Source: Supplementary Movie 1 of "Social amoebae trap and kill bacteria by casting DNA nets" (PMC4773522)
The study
The authors use the social amoeba Dictyostelium discoideum to examine how cells of its multicellular migrating slug stage respond to bacteria and to bacterial lipopolysaccharide (LPS). They take slugs apart into single cells and small clusters and film them in a dish.

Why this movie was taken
It is part of the basic description of disaggregated slug cells exposed to LPS. The cells are from the wild-type AX4 strain, according to the matching figure. The medium contains propidium iodide (PI, red), a DNA dye that does not cross intact membranes, so it reports DNA outside cells or in cells whose membrane is no longer intact. Upper panel: transmitted light with the red channel overlaid; lower panel: the same field, red channel alone. The methods give one frame every 5 min at 22 °C; the printed clock runs from 0 to 240 min. Scale bar 10 µm. The LPS source and dose for this movie are not stated, and there is no unstimulated control in the frames.

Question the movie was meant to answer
In slug cells exposed to LPS, where is PI signal found, what form does it take, and does it change over time?

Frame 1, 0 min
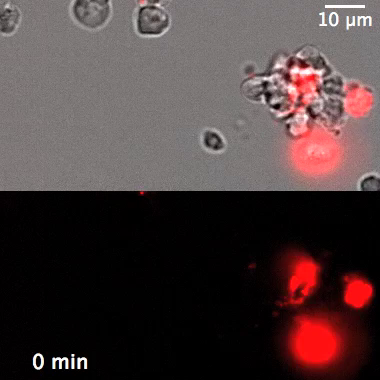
Dictyostelium amoebae feed alone on bacteria, but when starved they aggregate into a migrating slug of prestalk and prespore cells held together by adhesion and a cellulose-containing sheath. Other work shows that the slug also carries a small population of phagocytic sentinel cells, which take up bacteria and toxins and are shed with the sheath. Here the slug has been taken apart, and LPS stands in for bacteria. The experiment asks whether these cells expose DNA to the medium, either by losing membrane integrity or by releasing it, as neutrophils do when they cast extracellular traps.

At 0 min most cells still exclude PI, including nearly all the single cells and the outer cells of the one large cluster, so their membranes are intact. PI already marks three sites: irregular, patchy material among the cells in the cluster's core, a compact body of about 7 µm at its edge, and a broader, hazy mass beside it, probably out of focus. The compact body fits a permeabilised dead cell. The patchy material could be extracellular DNA lodged between cells, or debris from cells broken during disaggregation. Because this signal is present from the start, the frame alone cannot attribute it to LPS. No label identifies sentinel cells.

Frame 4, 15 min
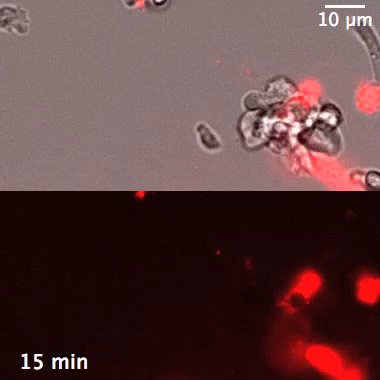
Live amoebae are rearranging the cluster while the PI-positive material stays extracellular or in bodies already permeable at the start; no previously dark cell clearly turns positive, so LPS has not caused visible mass lysis. The outer cells change shape and position between time points, which takes a working actin cytoskeleton.

As they move, the core signal separates into a rounded lump about 6 µm across, now exposed at the cluster's edge, and ragged material around a PI-excluding gap about 4 µm wide, perhaps an intact cell. At least part of the core signal may therefore be a dead cell, with loose DNA beside it.

The broad mass shifts away from the core, then between 10 and 15 min becomes a streak leading toward a neighbouring cell. That suggests soft, sticky DNA drawn out by moving cells, though focus or overlapping bodies could contribute. The compact body, in contrast, separates early and keeps its shape, like a dead cell. Background rises field-wide, so the faint haze is weak evidence for new release.

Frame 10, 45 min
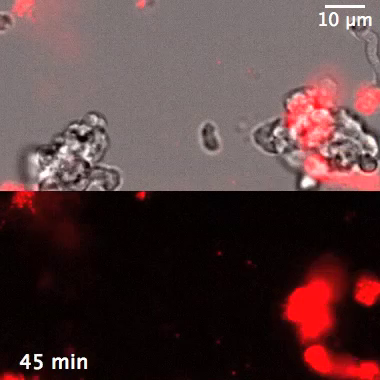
Live amoebae continue to knead the cluster, and PI-accessible DNA now occupies much more of its core. The rounded lump and ragged material spread around the PI-excluding gap by 25 min and become two lobes flanking it by 30–35 min. The gap narrows at 40 min and is gone by 45 min, leaving one lumpy mass about 12 by 15 µm. The background has fallen, so this is not a field-wide rise.

From 20 to 45 min the core's saturated area grows from about 30 to 105 µm², while the neighbouring streak's falls from about 95 to 50 µm². The streak joins the core at 20–25 min, separates by 40 min and touches it again, so cohesive material passing from streak to core could supply much of the growth, although some of the streak may have left view. Release, lost membrane integrity or rotation could supply the rest; the saturated signal shows area, not amount. The gap's cell may have left, been covered or become permeable. The compact body hardly changes, as expected of a dead cell.

Granular, hazy PI-positive material also appears beside cells at the field's edge, released there or carried in. The lone amoeba keeps changing shape and, like most of a newly arrived cluster, excludes PI, so death is not general.

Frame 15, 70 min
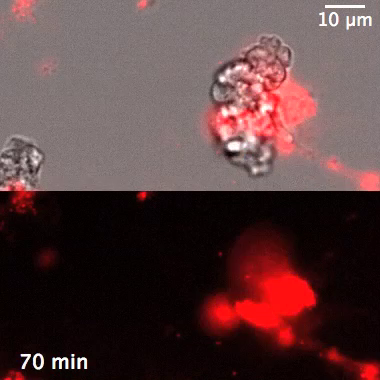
Live amoebae are merging into a larger aggregate and hauling PI-accessible material with them, some of which now lies clearly outside any cell. A small, mostly PI-excluding cluster arrives at 55 min and joins by 65 min. The lone amoeba excludes PI to 60 min, then disappears where the aggregate advances, so it probably joined too.

The core mass is rounder at 50 min, then from 55–60 min a lump about 10 µm across protrudes from the cells without a cell outline of its own. By 65–70 min a beaded strand runs about 20 µm from the aggregate to the field's edge. Its far end is a bright patch that has stayed there since the early streak reached it at 20 min, so the strand is probably what remains of that streak, drawn thin as cells pull away. This strengthens the case for cohesive extracellular DNA, although lysis debris could behave similarly. The band through the aggregate widens as the streak disappears, so merging of existing material, with rearrangement and out-of-focus light, can explain it without new release.

The compact body is no longer separable after 55–60 min; it may have been incorporated or left view. The granular material at the field's edge stays put, probably stuck to the dish.

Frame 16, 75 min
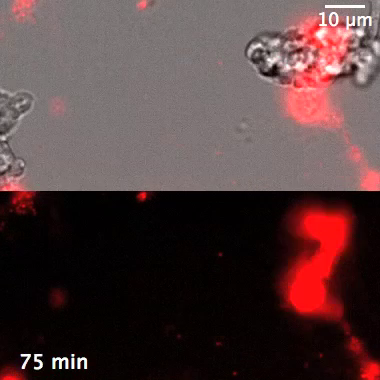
The live amoebae carry their aggregate about 20 µm in 5 min while towing cohesive PI-positive material. Small particles on the dish hold their positions, so this is not stage drift. The speed, about 4 µm/min, suits crawling amoebae, although passive swinging could contribute.

The cells turn and lengthen, leaving the outer lump, which moves only about 5 µm, trailing on the bare side. The core material is drawn into one continuous, bent band about 24 µm long, from between the cells into this lump. The beaded strand keeps its far end in place and pivots there, shortening from about 20 to 15 µm. It was therefore not stretched further; it probably acts as a flexible tether, stuck to the dish or to something out of view. This favours viscous extracellular DNA, from release or lysis, over a row of dead cells.

Cells at both ends of the aggregate still exclude PI. The separate lobe and haze seen at 70 min are no longer distinct, probably through rotation and refocusing, so there is no clear evidence of new release.

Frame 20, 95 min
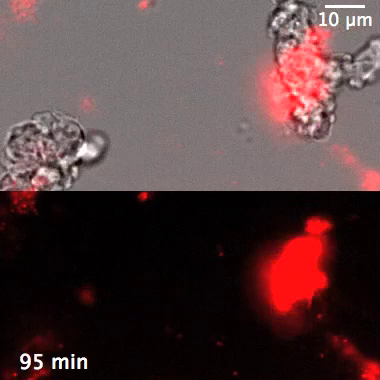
The live amoebae pull the PI-positive material into a compact mass while their aggregate turns and reverses direction. The bent band shortens and thickens by 90 min, and by 95 min it is about 14 by 19 µm with a small lump set apart. Part of it bulges past the cell outlines, so not all of it lies inside cells. PI-excluding cells still flank it. Gathering existing DNA explains this without new release, although saturation would hide modest additions. The hazy lobe reappears beside the band at 80–85 min, supporting rotation and refocusing as the reason it was lost at 75 min.

The strand follows the aggregate's turns, then by 95 min its visible link is gone while its far end stays put. It probably snapped or pulled off, though a thread too thin to detect could remain.

A second cluster, its cells mostly excluding PI, crawls into view. At 85–90 min it too carries or covers a saturated PI-positive mass, at least 6 µm wide, at its underside where it meets the field's edge, and fainter haze lies inside it. So living cells beside bare PI-positive material are not unique to the first aggregate. Whether this material was carried in, was already lying there or came from a few permeable cells is not shown.

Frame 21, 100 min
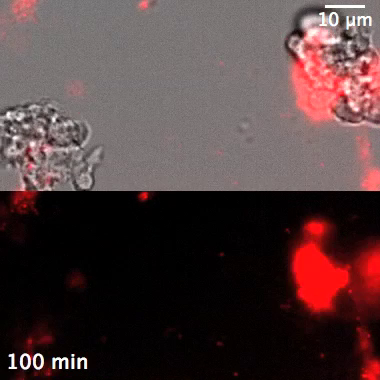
The live amoebae move across the PI-positive material instead of dispersing it. The aggregate shifts and turns over 5 min, while the core mass follows by only about 5–6 µm and keeps nearly the same size, about 14 by 17 µm. Much of its outer side now lies bare, without a cell outline, which again fits cohesive extracellular material stuck to the cells' surfaces. The small lump stays almost in place, linked to the mass by haze.

The strand swings upright to point at the aggregate's new position, with faint beads between them, while its far end holds. This weakens my 95 min reading that it broke; a thin link probably persisted.

A blurred PI-positive lobe appears on the aggregate's far side as the haze on the near side fades. Rotation could explain this, or arriving cells carried it in; new release is not shown.

The second cluster still mostly excludes PI, and its amoebae change shape actively. Its internal haze now resolves into small spots, perhaps ingested or trapped fragments, so there is no sign of widespread lysis.

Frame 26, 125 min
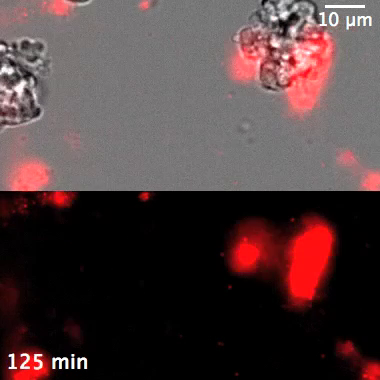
The live amoebae keep remodelling the extracellular PI-positive material, and they also leave some of it behind. As their aggregate turns away and returns, a ragged foot of the core mass holds its place from 105 through 115 min, so it is probably stuck to the dish. The rest stretches to about 23 µm and is notched by rounded, PI-excluding cells pressed into it. By 125 min it has compacted to about 10 by 18 µm and its lower end has shifted. A blurred lobe now appears on the opposite side; rotation or rearrangement could place it there without new release.

The strand has no visible link to the aggregate by 110 min. An amoeba touches its free end at 115 min and the strand leans toward it; by 125 min it has collapsed into a clump near its fixed end, as slack, sticky material would.

The second cluster withdraws, still mostly excluding PI, and from 105 min exposes a mass about 10 µm across that has no cell outline and then roughly stays put. Saturated material already showed at that cluster's underside at 85–90 min, so this mass is more likely uncovered or dragged than newly released, although local lysis cannot be excluded.

An amoeba enters beside the granular patch at 120 min. By 125 min PI-positive material lies where it had been and the original patch is fainter, so that patch may be less firmly stuck than I suggested.

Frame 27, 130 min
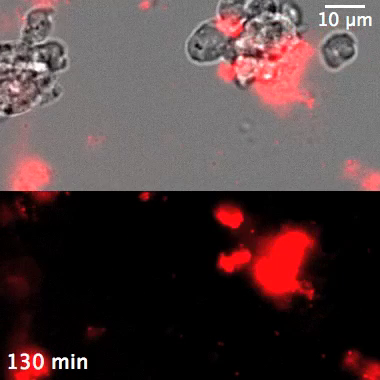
The live amoebae are separating parts of the PI-positive material as their aggregate loosens. The single blurred lobe opposite the core mass gives way to two sharp pieces, each about 5 by 7–8 µm and wedged against or between PI-excluding cells. Its broad halo at 125 min was probably one of these pieces out of focus, so cell rearrangement explains the pair without new release.

The core mass shifts about 7 µm toward the cells and broadens to about 14 by 17 µm, while a frayed tag lags on its bare side. The tag lies exactly where the ragged foot held at 105–115 min, so that foot has probably stayed stuck while the mass above it moved. Cohesive, sticky DNA pulled from one side would fray this way. Turning a flat face to the camera could explain the larger area, although release is not excluded.

A large, smooth-edged amoeba on the aggregate's flank and a newly visible lone one beside it both exclude PI; the latter either detached or crawled in. The second cluster advances again, still mostly excluding PI, and the mass it exposed earlier stays put.

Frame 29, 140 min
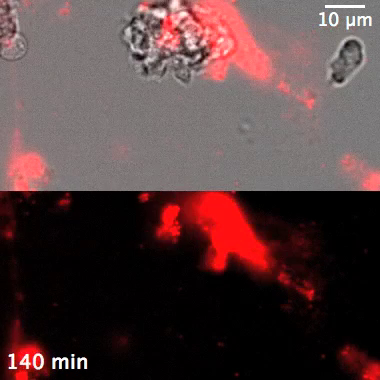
The live amoebae pull the core mass away from a point where it is stuck, drawing extracellular PI-positive material into a thread. As the aggregate moves about 10 µm from 135 to 140 min, the mass follows and elongates to at least 20 µm, running out of view. The frayed tag's far end does not move, and the material behind it thins into a beaded trail about 10 µm long. Faint haze remains where the mass had been, probably DNA residue left on the dish.

The lower of the two pieces rejoins the core at 135 min as a side arm, so its separation at 130 min was temporary or only apparent. The other lies among the aggregate's cells. Merging and stretching explain the new outline without new release.

The second cluster withdraws, and a faint PI-positive thread now runs about 20 µm from its deposited mass toward it, which favours material pulled from these cells over purely local lysis. The lone amoeba elongates and still excludes PI.

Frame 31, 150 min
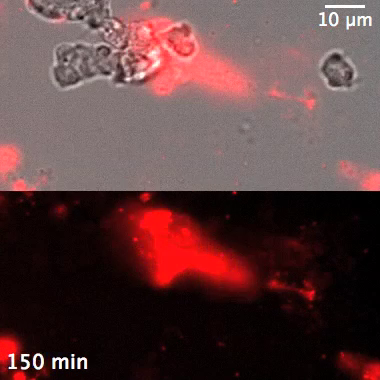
The live amoebae are stretching the PI-positive mass between themselves and its anchored end. As the aggregate loosens and sends out a broad cellular arm away from the mass, the side arm nearest the cells shifts about 14 µm in 10 min, but the outer tip moves only about 5 µm, so the two splay apart. The trailing thread keeps its far end fixed and looks thinner and more continuous, which fits viscous DNA under tension.

The granular piece among the cells is pitted by rounded dark gaps at 145 min, then joins or overlaps the core at 150 min. With more of the core back in view, the larger outline does not demonstrate release. A cell lying against the mass retains a distinct outline over dimmer signal, probably excluding PI, as the cellular arm and lone amoeba clearly do.

The second cluster's deposited mass, which I took to be stationary, shifts about 5 µm and leaves fragments behind; its thread is gone by 145 min. Cells out of view may be pulling it.

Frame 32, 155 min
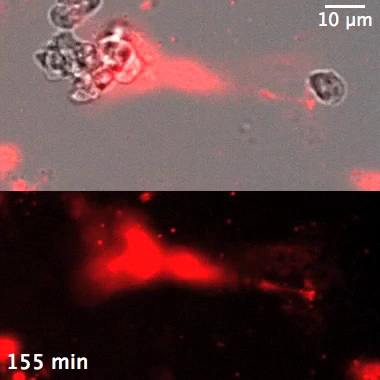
The live amoebae keep drawing the anchored PI-positive mass toward themselves, and it behaves as one cohesive, deformable body. As the aggregate pulls in its broad arm and shifts a few micrometres away from the anchor, the mass's outer tip follows by about 7 µm, faster than over the previous 10 min. A dimmer waist now divides two saturated lobes. The anchored thread holds its far end while its near end extends about 3 µm toward the mass, becoming straighter and faintly linked to it, as expected of viscous DNA under tension.

The side arm now points beneath the aggregate and ends in blur, so it probably swung below or above focus; this does not demonstrate new release. Weak haze also overlaps a cell at the aggregate's far edge, from carried material, out-of-focus light or early permeability.

The lone amoeba crawls about 5 µm to the thread's anchor and touches or nearly touches it, still excluding PI. The anchor has not moved, and nothing yet shows pulling or uptake.

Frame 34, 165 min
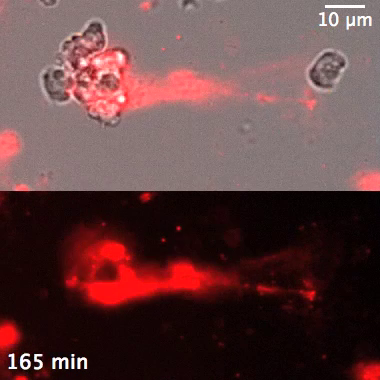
The live amoebae keep hauling the PI-positive mass toward themselves while wrapping closely around it. Its saturated body stays about 29 µm long as its outer tip moves roughly 5 µm cellward, and the waist becomes a bright bridge, supporting one cohesive body. The blurred arm beneath the aggregate sharpens by 160 min and is saturated by 165 min, mainly through movement into focus, so new release is not shown. PI-positive material now encircles a dark gap about 5 µm wide that matches a cell outline, probably an intact amoeba pressed into extracellular DNA; permeability of neighbouring overlapped cells is unclear.

The thread's anchor holds. Faint haze above it resolves into a second strand fanning from the mass, perhaps residue drawn taut.

The lone amoeba leaves the anchor by 160 min, then moves partway back, still excluding PI: its contact was transient, without visible pulling or uptake. Cells touching the aggregate's far side separate and mostly leave view.

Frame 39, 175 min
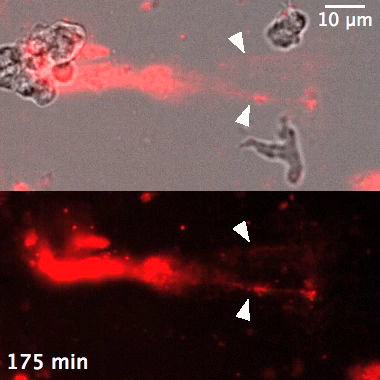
The live amoebae are now pulling the PI-positive mass out lengthwise between themselves and its anchor. As the aggregate crawls about 12 µm away, the mass's saturated body lengthens from about 29 to 34 µm, mostly by 170 min. Its outer lobe follows by only about 7 µm, so the lag stretches existing material without requiring new release. The anchor holds while the thread's faint near end reaches about 6 µm farther toward the mass. The second strand persists at the other marked position, so the fan is a stable extracellular structure, probably viscous DNA.

The PI-excluding gap is lost as cells slide off, leaving a bare finger of extracellular material. A rounded cell near the gap's former position now overlaps PI signal; it may be covered or newly permeable.

Two separate amoebae at 170 min largely exclude PI, as do the compact one or pair and the branched one at 175 min, though their identities are uncertain. Small PI-positive spots shift with the compact one, probably stuck to it or ingested.

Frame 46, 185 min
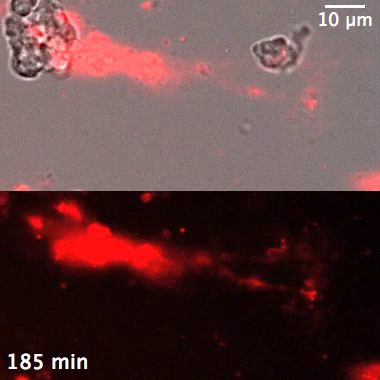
The live amoebae now gather the stretched PI-positive mass back into a thicker body. As the aggregate turns and pulls sideways, the mass's saturated body shortens after 180 min from about 34 to 27 µm and thickens, its waist largely fills, and it meets the separate side lobe. Recoil and gathering of viscous DNA explain this without new release, though saturation hides the amount.

At 180 min an elongated, PI-excluding amoeba lies against the bare outer lobe, where the thread joins the mass continuously. It is probably the branched one and is gone by 185 min, so it may have joined the aggregate. While it lies there the thread's inner clump is about 2.5 µm nearer the mass than at 175 min; by 185 min the clump has slipped nearly 2 µm back toward the fixed anchor and the link to the mass looks patchier. The pull therefore rose and then eased, with elastic recoil, uneven thinning or partial rupture all possible.

The compact amoeba crawls about 7 µm onto the second strand. The straight strand fades and a kinked PI-positive filament appears beneath or within the cell, probably strand material crumpled by it; uptake is possible but not shown.

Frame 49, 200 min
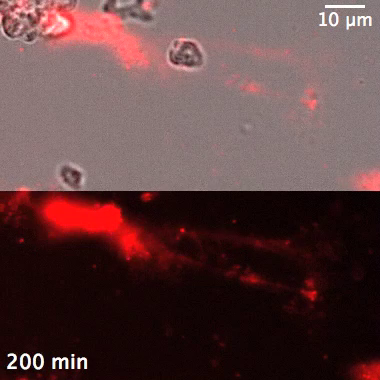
A single live amoeba now deforms the extracellular DNA as it crawls along it. The compact amoeba travels about 23 µm toward the main mass, mostly by 195 min. At 190 min the second strand bends into a peak at the cell's edge; once the cell moves on, the strand straightens again, as a flexible, adhesive thread under tension would. This supports crumpling over uptake at 185 min. By 200 min the cell is a dark gap bordered by faint PI-positive material, so its membrane still excludes PI.

The aggregate hauls the mass farther away while the thread's anchor holds. The mass's outer lobe thins to a dimmer, angled tail, and the saturated body is about 20 µm long at 200 min. An elongated amoeba crosses this lobe at 195 min and may have helped reshape it. Stretching, gathering and refocusing explain the change without new release. The small amoeba newly visible below also excludes PI, so there is still no general lysis.

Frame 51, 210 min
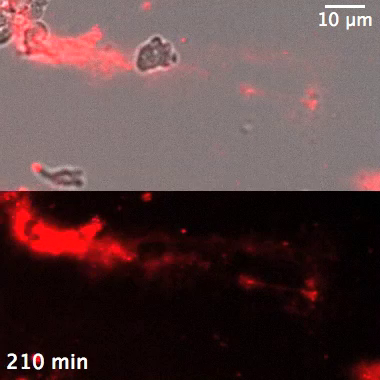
The live amoebae keep hauling and reshaping the extracellular PI-positive mass while its old link to the anchor fails. Its leading end follows the aggregate by about 7 µm, but its outer tail follows by only about 4 µm and frays. A small amoeba lies on the mass at 205 min; by 210 min a bare spur projects there, probably drawn out by that cell. A rounded cell cuts a PI-excluding notch beside the aggregate, so it is probably intact.

The lower thread's anchor and inner clump hold, joined by a thin fibre, but a dark gap now separates them from the material near the mass, suggesting rupture. The second strand fades. The compact amoeba, still excluding PI, crawls about 7 µm to the mass's tail. A bright bead that lay beside its path before it arrived is drawn about 2 µm toward the cell at 205 min and springs back by 210 min, so it is elastically held outside the cell rather than ingested or dropped.

Below, an amoeba extends a thin process ending in a PI-positive bead about 2.5 µm wide, probably adherent DNA; its body excludes PI. None of this demonstrates new release.

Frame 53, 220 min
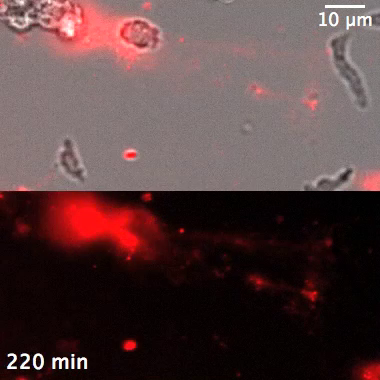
The live amoebae stop towing and move back toward the anchor, so the extracellular PI-positive mass slackens instead of being pulled farther. The aggregate's near edge advances about 8 µm by 220 min, and the mass's outer lobe shifts the same way. Its blur suggests that rotation lifted part of it out of focus, so the larger halo does not show release. The lower thread's inner clump springs about 2 µm toward its fixed anchor by 215 min, which supports rupture or loss of tension. A bead near the tail is drawn about 2 µm toward the compact amoeba, then returns, as if elastically tethered. That amoeba rounds up over the mass; overlapping signal leaves its permeability unclear.

An amoeba touches the anchor at 215 min without displacing it; an elongated, PI-excluding one, probably the same cell, then borders the second strand's end.

The amoeba below has lost its bead. A smooth PI-positive body about 3 µm long, probably that bead, drifts free, so it was more likely a compact cell fragment than loose DNA.

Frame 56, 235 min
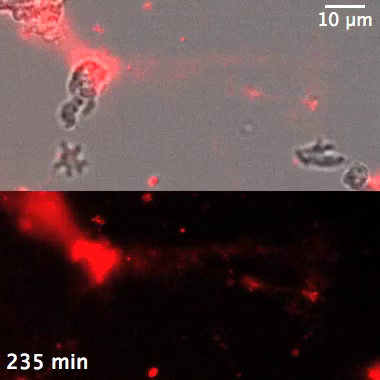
The live amoebae resume towing, so the slackening at 220 min was only a pause. By 225 min the aggregate withdraws about 9 µm, then creeps partway back. The extracellular PI-positive mass follows and splits around a rounded cell, probably the compact amoeba. That cell forms a dark gap at 225 min, so its membrane was probably intact despite the earlier overlap. By 235 min the mass has gathered into a sharp, saturated wedge beside this cell, joined to the aggregate by a blurred column; reshaping and refocusing explain this without new release.

One lobe leaves a beaded remnant that stays put, so sticky DNA is being shed onto the dish. The lower thread's anchor holds, but its inner clump shifts about 1.4 µm back toward the mass, so a thin link may survive the presumed rupture.

A branched amoeba passes beside the anchor at 230 min; by 235 min one nearby, perhaps the same cell, has a PI-positive spot at its edge, either adherent or ingested. The visible single amoebae otherwise exclude PI.

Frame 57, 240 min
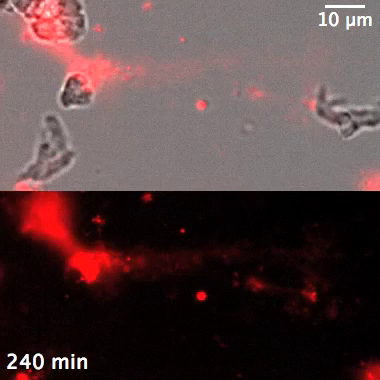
The live amoebae slacken their pull once more, and the extracellular PI-positive mass is still tied to them after four hours. The aggregate's edge swings about 6 µm toward the anchor side, and the lower thread's inner clump slips back about 1 µm toward its fixed anchor, as expected if tension falls. The wedge draws in, leaving beads and haze on its outer side, so sticky DNA is probably still being shed. The column joining it to the aggregate is now saturated; gathering or refocusing explains this without new release.

The rounded cell crawls about 4 µm partly clear and is mostly dark to PI, which supports an intact membrane. A branched amoeba now touches the anchor without displacing it; faint haze over it could be residue or uptake.

A round PI-positive body appears in open medium, probably the one that lay about 23 µm away at 235 min, drifting free.

Overall, PI marks mainly persistent, deformable extracellular material amid living cells. Since much was present at 0 min and there is no control, the movie cannot attribute it to LPS.

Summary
When the slug is taken apart, its amoebae stay motile and adhesive. Here they regroup while handling PI-accessible DNA. At 0 min PI already marks patchy core material, a compact body that is probably a dead cell, and a hazy mass that soon becomes a streak. By 45 min the core signal has spread to about 12 by 15 µm while the streak shrinks, so transfer from the streak probably contributes, with release or lysis possible. From 55–70 min part of it protrudes beyond cell outlines as a lump and a beaded strand, and the moving aggregate tows it.

A foot of the mass sticks to the dish by 105 min and stays there to 240 min. From 135 min the amoebae pull the mass away from this anchor, drawing out a thread. The saturated body reaches about 34 µm at 175–180 min, then is gathered back. The thread's visible link fails around 210 min, although a thin connection may survive. By 240 min the mass still joins the aggregate, with residue left behind. Most visible amoebae exclude PI throughout, so the cells keep working without general lysis beside cohesive, probably viscous DNA.

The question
The movie answers this partly. PI signal lies mainly outside cells, as irregular masses, lobes and threads among or attached to living amoebae (95, 150, 185 and 240 min), with some compact bodies that fit dead cells or fragments (0 and 240 min). It changes clearly in shape and position: patchy at 0 min, a large mass by 95 min, anchored and stretched by 150–185 min, thinned and partly shed by 240 min. The saturated area in the whole field goes from about 140 µm² at 0 min to about 200 µm² at intervals between 85 and 150 min, then to about 100 µm² by 240 min, so no lasting build-up is seen. Whether the amount of DNA rises is unclear, because saturation, focus and material entering or leaving obscure it. The enlargement after 15–20 min could include release, but the shrinking streak could supply much of it. Without an unstimulated control, LPS cannot be named as the cause, nor the releasing cells identified.

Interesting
1. The extracellular material stretches, gathers and holds one anchor for over two hours, like a viscoelastic, adhesive gel (fairly sure). Slug sheath or adhesion proteins might bind the DNA and strengthen it. Adding DNase or cellulase during towing, with cellulose staining, would show which component carries the load.

2. Single amoebae crawl along or touch the DNA without clear harm: one bends a strand that straightens after it leaves (185–200 min), a tethered bead is drawn toward it and springs back twice (205–220 min), and another amoeba touches the anchor at 240 min. They may adhere to DNA without eating it (moderately sure; a few faint internal spots remain ambiguous). Confocal imaging with a membrane marker and pre-labelled DNA would test uptake.

3. The PI-excluding gap in the core closes at 40–45 min as the signal spreads. One cell may have released DNA or become permeable, or simply have moved (unsure). Other work reports that sentinel cells build traps mainly from mitochondrial DNA, without immediate cell death (PMC4937021), so Z-stacks with membrane, nuclear and mitochondrial DNA markers, with and without LPS, would distinguish these and trace the DNA's source.

